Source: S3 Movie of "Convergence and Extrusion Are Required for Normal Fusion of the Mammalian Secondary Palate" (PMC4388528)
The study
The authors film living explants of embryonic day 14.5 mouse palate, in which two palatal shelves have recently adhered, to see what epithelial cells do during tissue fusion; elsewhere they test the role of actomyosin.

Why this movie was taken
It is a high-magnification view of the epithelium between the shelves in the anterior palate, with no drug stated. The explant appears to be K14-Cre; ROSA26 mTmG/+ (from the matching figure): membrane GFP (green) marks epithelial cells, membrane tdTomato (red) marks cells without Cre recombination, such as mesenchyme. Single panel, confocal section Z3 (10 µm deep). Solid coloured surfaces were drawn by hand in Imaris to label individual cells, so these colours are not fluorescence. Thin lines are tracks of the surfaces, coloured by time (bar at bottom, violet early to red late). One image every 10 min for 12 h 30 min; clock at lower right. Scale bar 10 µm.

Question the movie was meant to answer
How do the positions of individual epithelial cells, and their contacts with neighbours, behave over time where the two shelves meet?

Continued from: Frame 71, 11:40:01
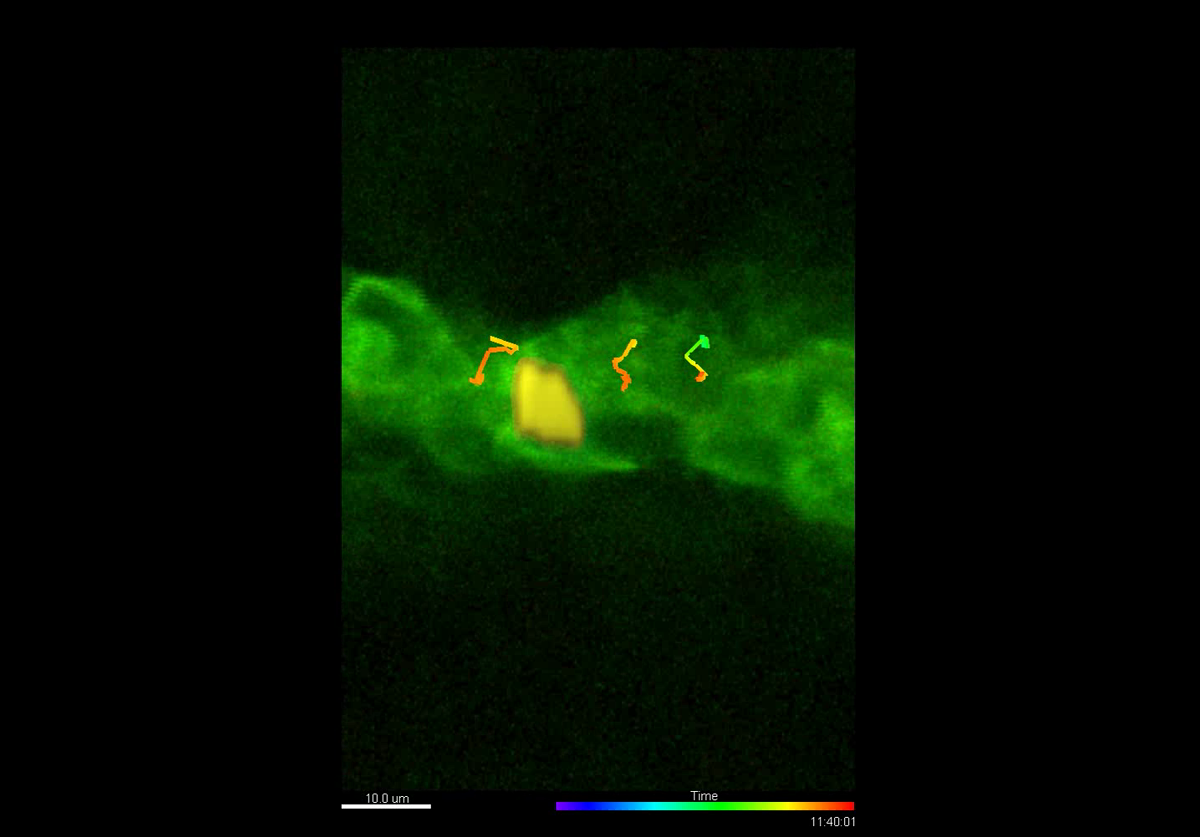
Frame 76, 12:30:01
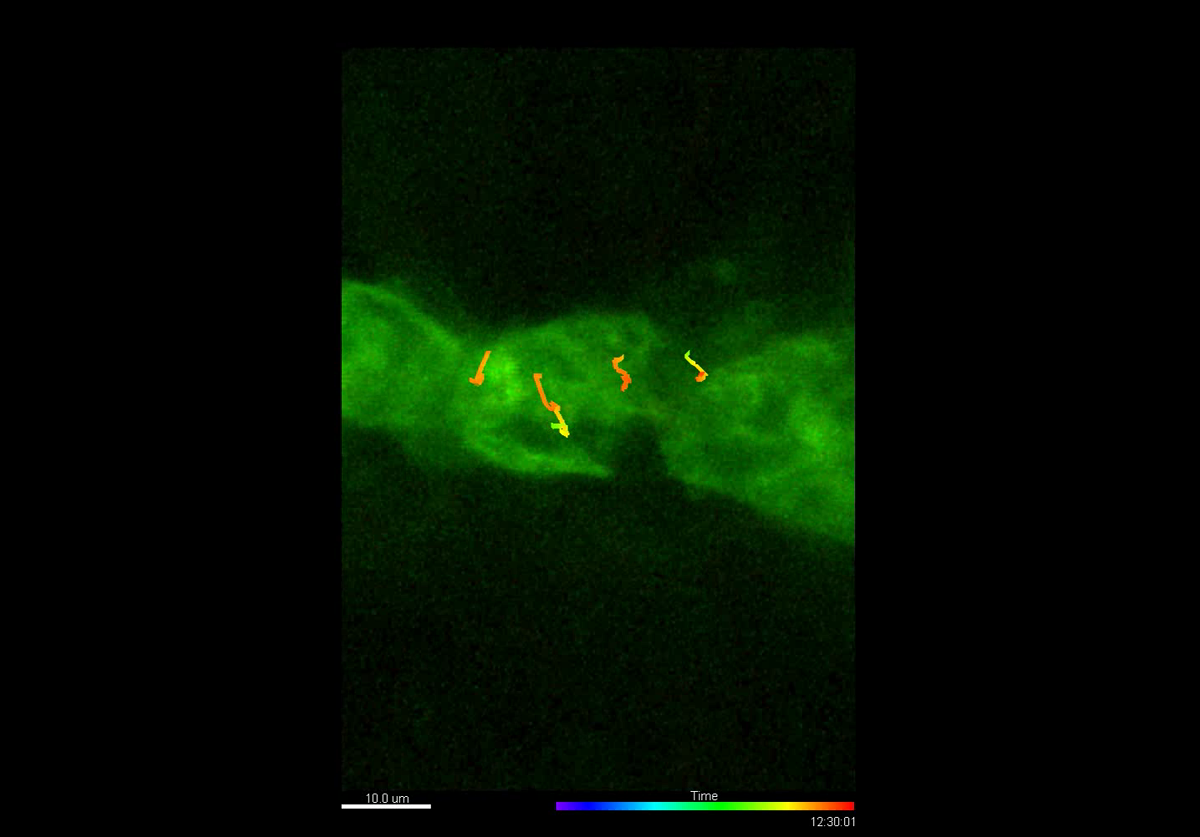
The third cell's marked surface jumps onto the line joining the original pair's last recorded positions, but the tissue does not clearly show a cell crossing. Between 11:50 and 12:00 the surface moves about 3 µm toward the pocket side and becomes smaller. The dim space that appears behind it is the dark profile the surface had covered until then: in the study's wider view of this field that profile stays within about 2 µm of its place beside the pocket-far edge, from 10:20 to 12:30. The jump is therefore probably a change in which profile was traced. The surface then narrows and is gone at 12:30; the cell left this plane or became untraceable.

Beyond that, the band narrows locally near the former partner's last position, to about 14 µm against 19 µm on either side, as a notch deepens from the pocket-far side. Cells leaving this point under actomyosin tension could thin it, as could tilt. In other work, small breaks in the palate seam enlarge as cells around them rearrange, leaving trails and islands of epithelium (PMC9188751); here dimmer GFP-positive tissue still bridges the narrow point, so no break is shown. tdTomato has faded too far for its absence to say whether mesenchyme is entering.

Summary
The palatal shelves' epithelia form a shared seam that must be removed to make mesenchyme continuous. If its cells survive, they must remodel cadherin junctions while staying cohesive. Here GFP-positive epithelium first nearly fills the plane, then narrows to about 50 µm by 3:20, 30 µm by 5:00 and 18 µm by 12:30, with a local narrowing to about 14 µm. Core GFP stays bright until after 8:00, so the main early narrowing is not bleaching; cells converge, leave this depth, or both. Within it, the marked pair's centres draw from 15 to 12 µm apart by 5:00, return to 16 µm at 8:20, fall back to 12.6 µm at 8:30, and are 16–17 µm apart from about 9:20. A third cell, followed from 3:30, wedges toward the opening space from 8:40 to 10:00. Its surface later advances to the line joining the pair's last recorded positions, but the dark profile it had covered stays behind, so the final exchange is not shown. The pair's surfaces are gone by 10:30 and 11:10. Convergence driven by actomyosin probably contributes, but force was not measured, and tilt and depth change could exaggerate the narrowing.

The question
Partly answered. Epithelial cells change position relative to one another, and their contacts behave selectively. The pair's rims press together around 2:30–3:30 in the study's wider view of this same field (S1 Movie). Later GFP-positive tissue lies between the two cells, and the third cell's tip points into that space by about 9:00–10:00. Meanwhile one pair member and the fourth cell stay side by side from 6:40 to at least 10:50, with a single membrane line visible between them in that wider view. Shared drift explains most of the movement along the seam, but not the pair's extra separation. This supports the start of intercalation, not a completed neighbour exchange: outlines are hand-drawn, the departing cell's outline is uncertain after 9:10, only one plane is shown, and the pair's markers vanish first.

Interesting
1. One pair of neighbours persists while another separates. Junctions may differ in adhesion or tension, or the lasting pair could be sisters. I am fairly confident of the pattern, but not the cause. Live E-cadherin and myosin reporters, junction laser cuts and lineage tracing would test this.

2. Narrowing is uneven: between 1:40 and 5:00 the bright pocket-far border of the core moves about 3 µm inward, while many flanking cells fade roughly in place. Convergence along the plane and exit toward another depth may occur together; other work describes seam epithelium migrating along the oral-nasal axis (PMC6562562). Confidence is moderate, because tilt could mimic the fading. Full-depth tracking, with and without acute myosin inhibition, would separate these.

3. All four marked cells are lost between about 10:30 and 12:30 as the band develops a narrow point. They may move to another depth before the seam breaks; death or lost traceability remain possible. tdTomato is already very dim in the flanking mesenchyme, so its absence at the narrow point says little. Confidence in an exit is low; full-depth tracking with nuclear and caspase reporters would distinguish these.

